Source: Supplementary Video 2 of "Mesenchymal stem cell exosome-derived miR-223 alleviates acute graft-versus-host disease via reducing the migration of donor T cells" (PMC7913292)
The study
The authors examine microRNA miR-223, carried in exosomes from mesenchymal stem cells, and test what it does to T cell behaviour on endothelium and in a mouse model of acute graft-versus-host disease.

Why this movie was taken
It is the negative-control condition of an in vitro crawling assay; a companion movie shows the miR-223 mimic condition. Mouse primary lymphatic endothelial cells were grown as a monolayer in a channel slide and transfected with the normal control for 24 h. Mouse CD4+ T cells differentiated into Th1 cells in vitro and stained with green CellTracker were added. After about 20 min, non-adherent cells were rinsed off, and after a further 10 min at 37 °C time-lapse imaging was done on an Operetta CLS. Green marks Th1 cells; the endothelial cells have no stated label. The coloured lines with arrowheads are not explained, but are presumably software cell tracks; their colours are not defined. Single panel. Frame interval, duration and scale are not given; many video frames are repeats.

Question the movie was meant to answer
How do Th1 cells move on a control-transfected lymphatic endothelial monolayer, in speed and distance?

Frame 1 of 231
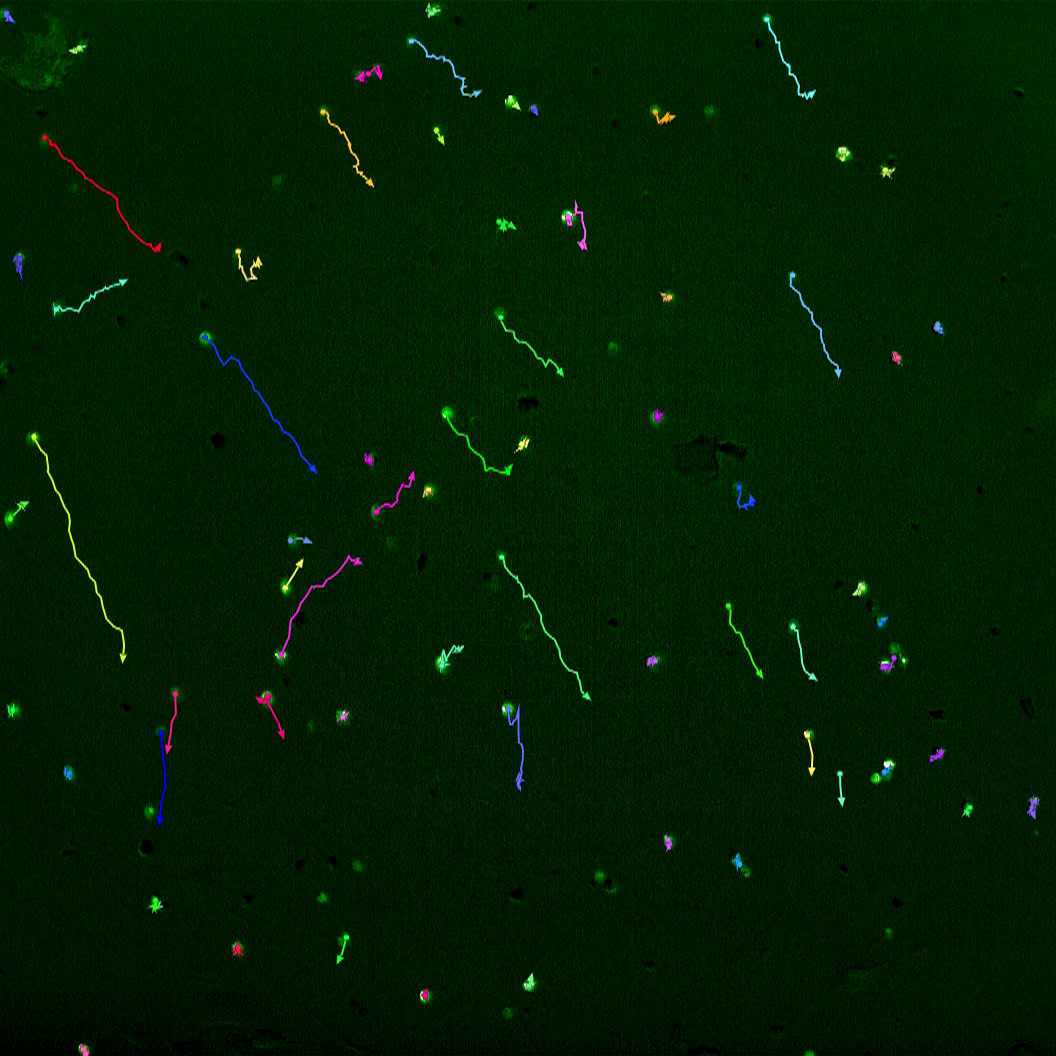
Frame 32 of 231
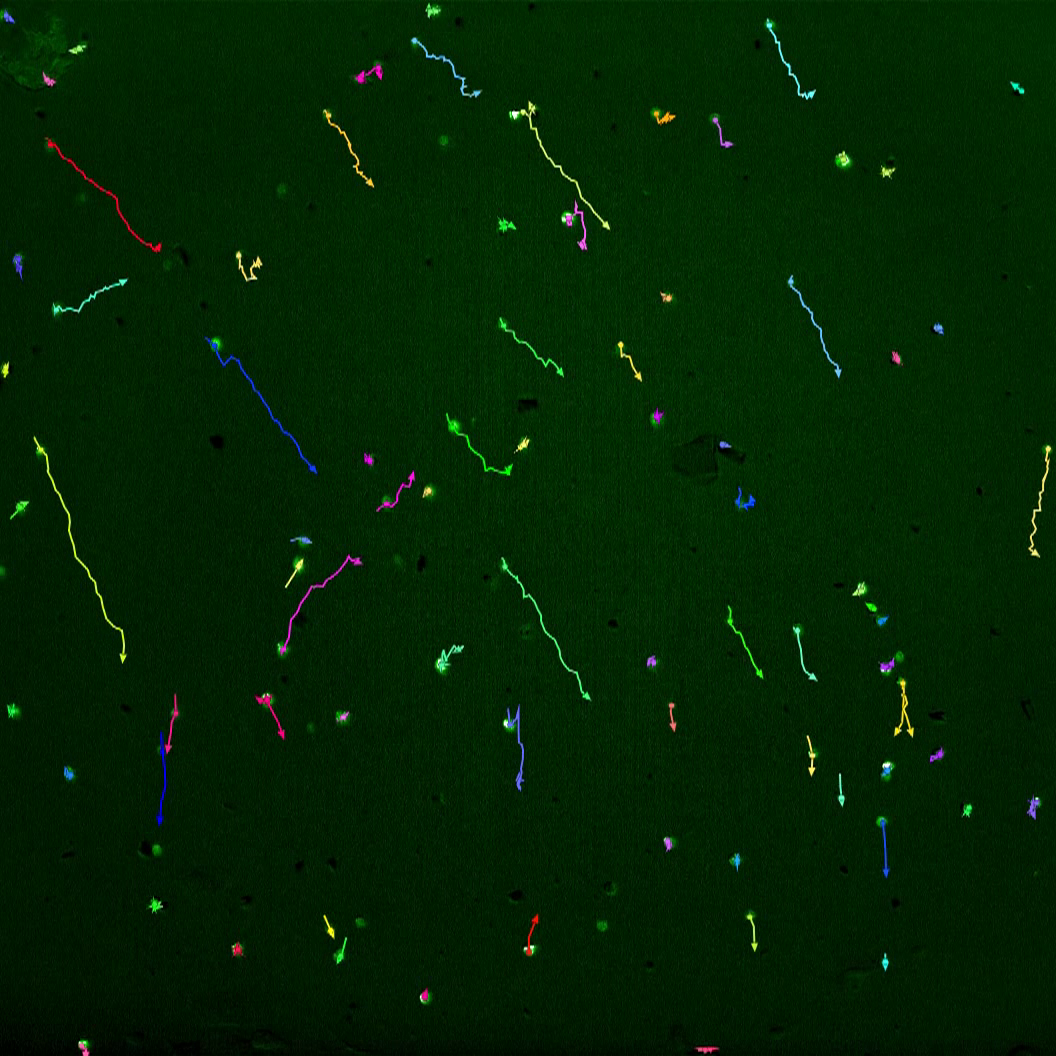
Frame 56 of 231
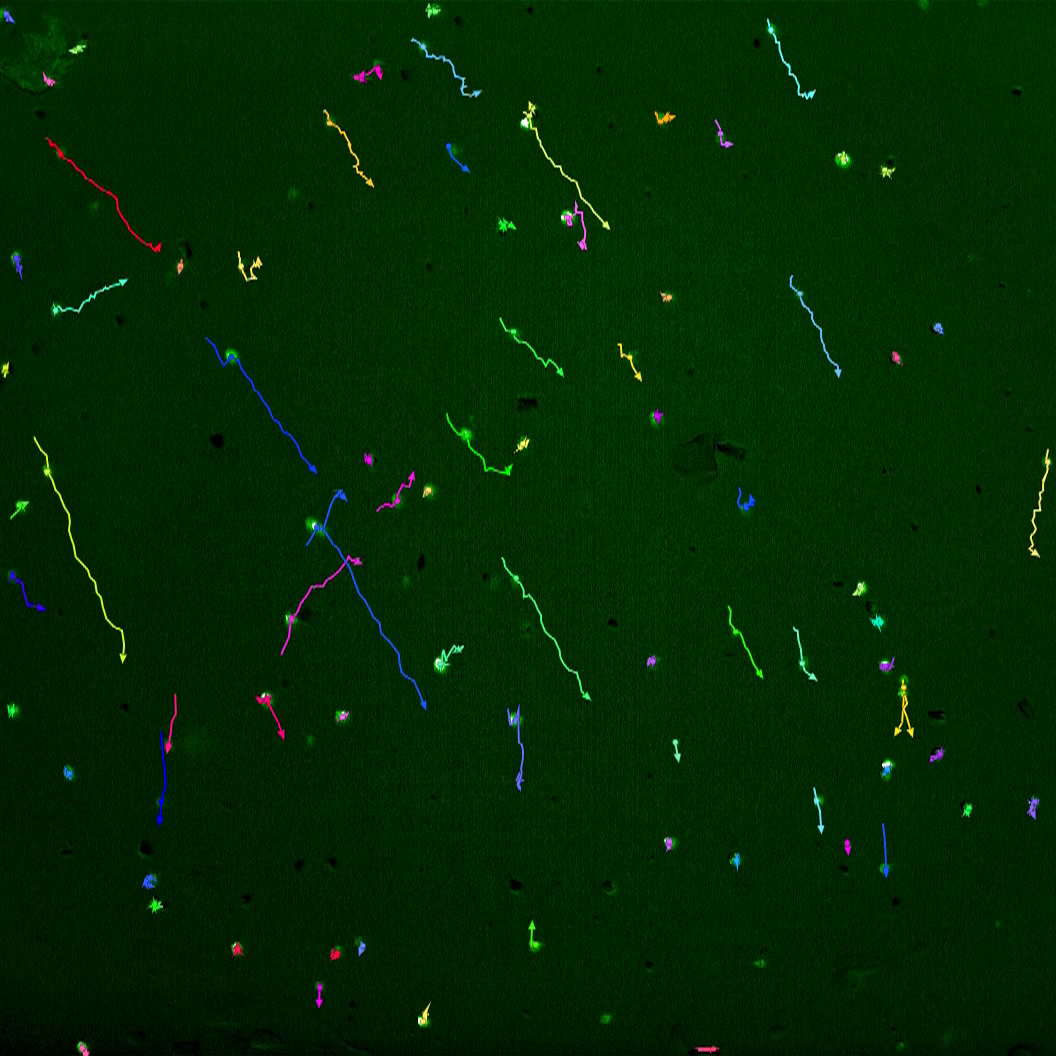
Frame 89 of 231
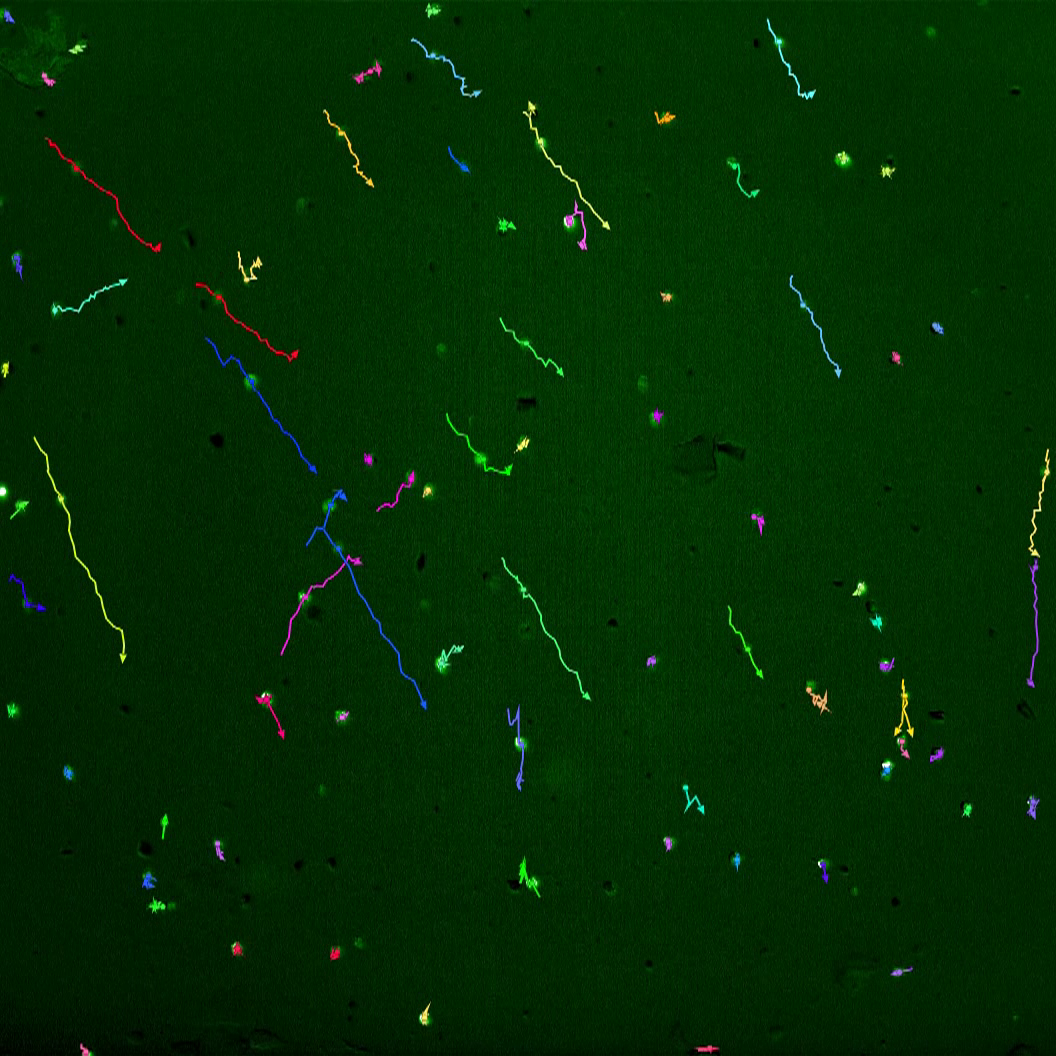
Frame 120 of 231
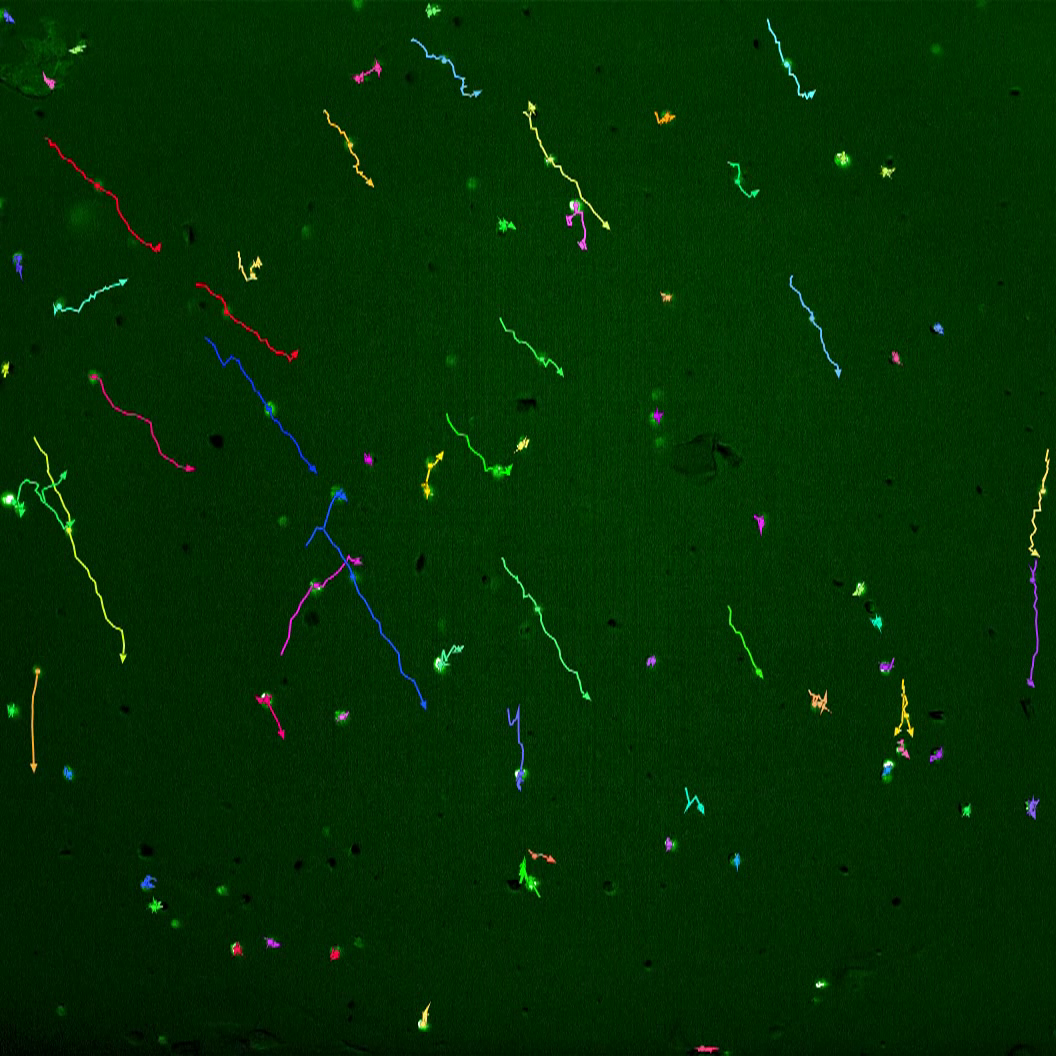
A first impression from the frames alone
The exceptions share a second heading, roughly across the common one. Frames: several cells that break from the common downward-right heading move in a similar direction, upward and to the right. They include the long climber left of centre, the climbing cell of the forked pair, a short-track cell beside it and the late crawler near the upper left edge. I see few sustained moves up and to the left, which would be directly upstream there. Inference: if these were simply upstream crawlers or random walkers, their directions should oppose the heading or scatter. A shared crosswise direction could be active upstream crawling plus sideways drift, alignment to the unlabelled endothelial cells, or a second cue such as a chemokine gradient. Established: T cells can crawl against flow on ICAM-1, so direction carries information about the ligands used. The number of such cells is small.

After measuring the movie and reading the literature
Climbing T cells share the crowd's rightward bias
Most moving T cells go down or down-right in the picture and all five clean exceptions climb to the right, but nearly all the other cells move right too, so one shared bias with ordinary scatter accounts for them without a second heading.

The test that decides most came out against a second heading. In this control movie five of five clean climbing Th1 cells go up and to the right, as the first reader saw. But 45 of 51 down-going cells also go right. Five of five is then what a shared rightward bias gives (p=0.54). A single bell-shaped spread of velocities predicts 6.6 upward cells, 92% of them rightward. The first reader reasoned that random walkers would scatter evenly; biased ones would not.

The observation is real. The movie has about 27 distinct images. Stationary cells and dark spots hold still. I tracked the green cells afresh and found eight upward tracks, none leftward. By eye one was false, one spliced and one meandering. Across nine settings there were six or seven up-right tracks and no up-left one. In the miR-223 mimic movie six of six checked climbers go up-right, though looser settings give up to two up-left tracks. The bias is thus in both conditions, which suggests the setup rather than the microRNA (inference).

Several measurements lean the other way. Climbers' headings here are tighter than independent sideways speeds would give (p=0.025; mimic 0.12). Mimic climbers go right more than their neighbours (0.035). Vertical speeds look split here (p=0.035) but not in the mimic (0.49). An earlier fit on unchecked, filtered tracks preferred several components. Climbers' sideways speed does not follow that of neighbours. These are uncorrected tests on five and six cells.

Four of five climbers passed down-going cells within about 21-31 pixels in the same image, so one fluid stream cannot simply carry both. That allows active crawling by some cells but does not prove upstream crawling. Subtracting neighbours' motion turns the climbers' mean heading from 38 to 104 degrees, partly because they were chosen for climbing.

What causes the bias is untested. No flow is stated, and there are no usable passive particles, flow-off control or endothelial borders. I put one biased population at 60%, two flow-related classes at 20%, a true second cue at 8%, with passive transport and error taking the rest.

The paper plots speed and distance, not direction; Fig. 3 and Fig. S2 concern ICAM-1 level. The nearest opened paper shows CD4 T cells going upstream on ICAM-1 under applied shear; a review describes opposite populations on mixed ligands. What is left is an unexplained rightward bias in two movies, worth checking because speed and distance there may include it.

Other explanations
1. Two motility classes, one moving with and one against the long-axis part of a weak flow, sharing a sideways push (about 20%). For: 4 of 5 climbers (4, 21, 25, 48) pass down-going cells within about 21-31 px in the same image, so a single fluid stream does not carry both; down headings spatially coherent (p=0.001). Against: one Gaussian suffices; mimic down headings not coherent (p=0.79); no flow stated or measured.
2. A true second heading from endothelial alignment or a gradient (about 8%). For: tight headings here (p=0.025); rightward excess in mimic (0.035). Against: borders and cues unseen; a check model comparison.
3. Passive transport or eddies (about 8%). For: some cells dim or defocused; mimic climbers dimmer than down cells (6.2 vs 11.5). Against: crosswise passing; control climbers brighter (16.4 vs 11.0).
4. Stage drift, splices, tracker error (about 4%). Against: static cells and spots. For: 3 of the 8 raw climbers here were false, spliced or meandering.
An exactly opposed crawl (180 deg) is outside the bootstrap gaps of 84-100 and 90-154 deg, subject to the same selection effects.

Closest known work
Nearest opened: PMC6527389 (passages around search words): human CD4 T cells under 100 s-1 shear go upstream on ICAM-1, downstream on VCAM-1, and upstream then randomly on HUVEC. Same: CD4 T cells with directional bias on ligand or endothelium. Differs: applied flow, human cells; no oblique heading in the passages read.
PMC10651737 (review, passages): random without flow; two opposite populations on mixed ICAM-1/VCAM-1 (citing Hornung 2020); neutrophils can cross shear (citing Phillipson 2009). Same: coexisting orientations. Differs: known flow; crosswise case is neutrophils. The cited papers were not opened.
PMC5741619 (abstract in search only): marginal zone B cells go up flow on ICAM-1.
PMC10204262 and PMC5431648 (search openings only): T cell arrest under flow, and trans-lymphatic migration; headings not mentioned in the openings.
Left as new: only an unexplained rightward bias of Th1 cells in two movies of a lymphatic assay with no stated flow.

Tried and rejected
My first draft favoured two classes at about 50%; the shared-bias test came out against it and I lowered it. Stage drift rejected. Dark spots as drift tracers: most static, moving ones seem to be halos of bright cells. Shared time fluctuations between cells: none beyond stage jitter. Searches for oblique or chiral leukocyte movement returned nothing relevant. Mimic tracks thin out when linking is tightened.

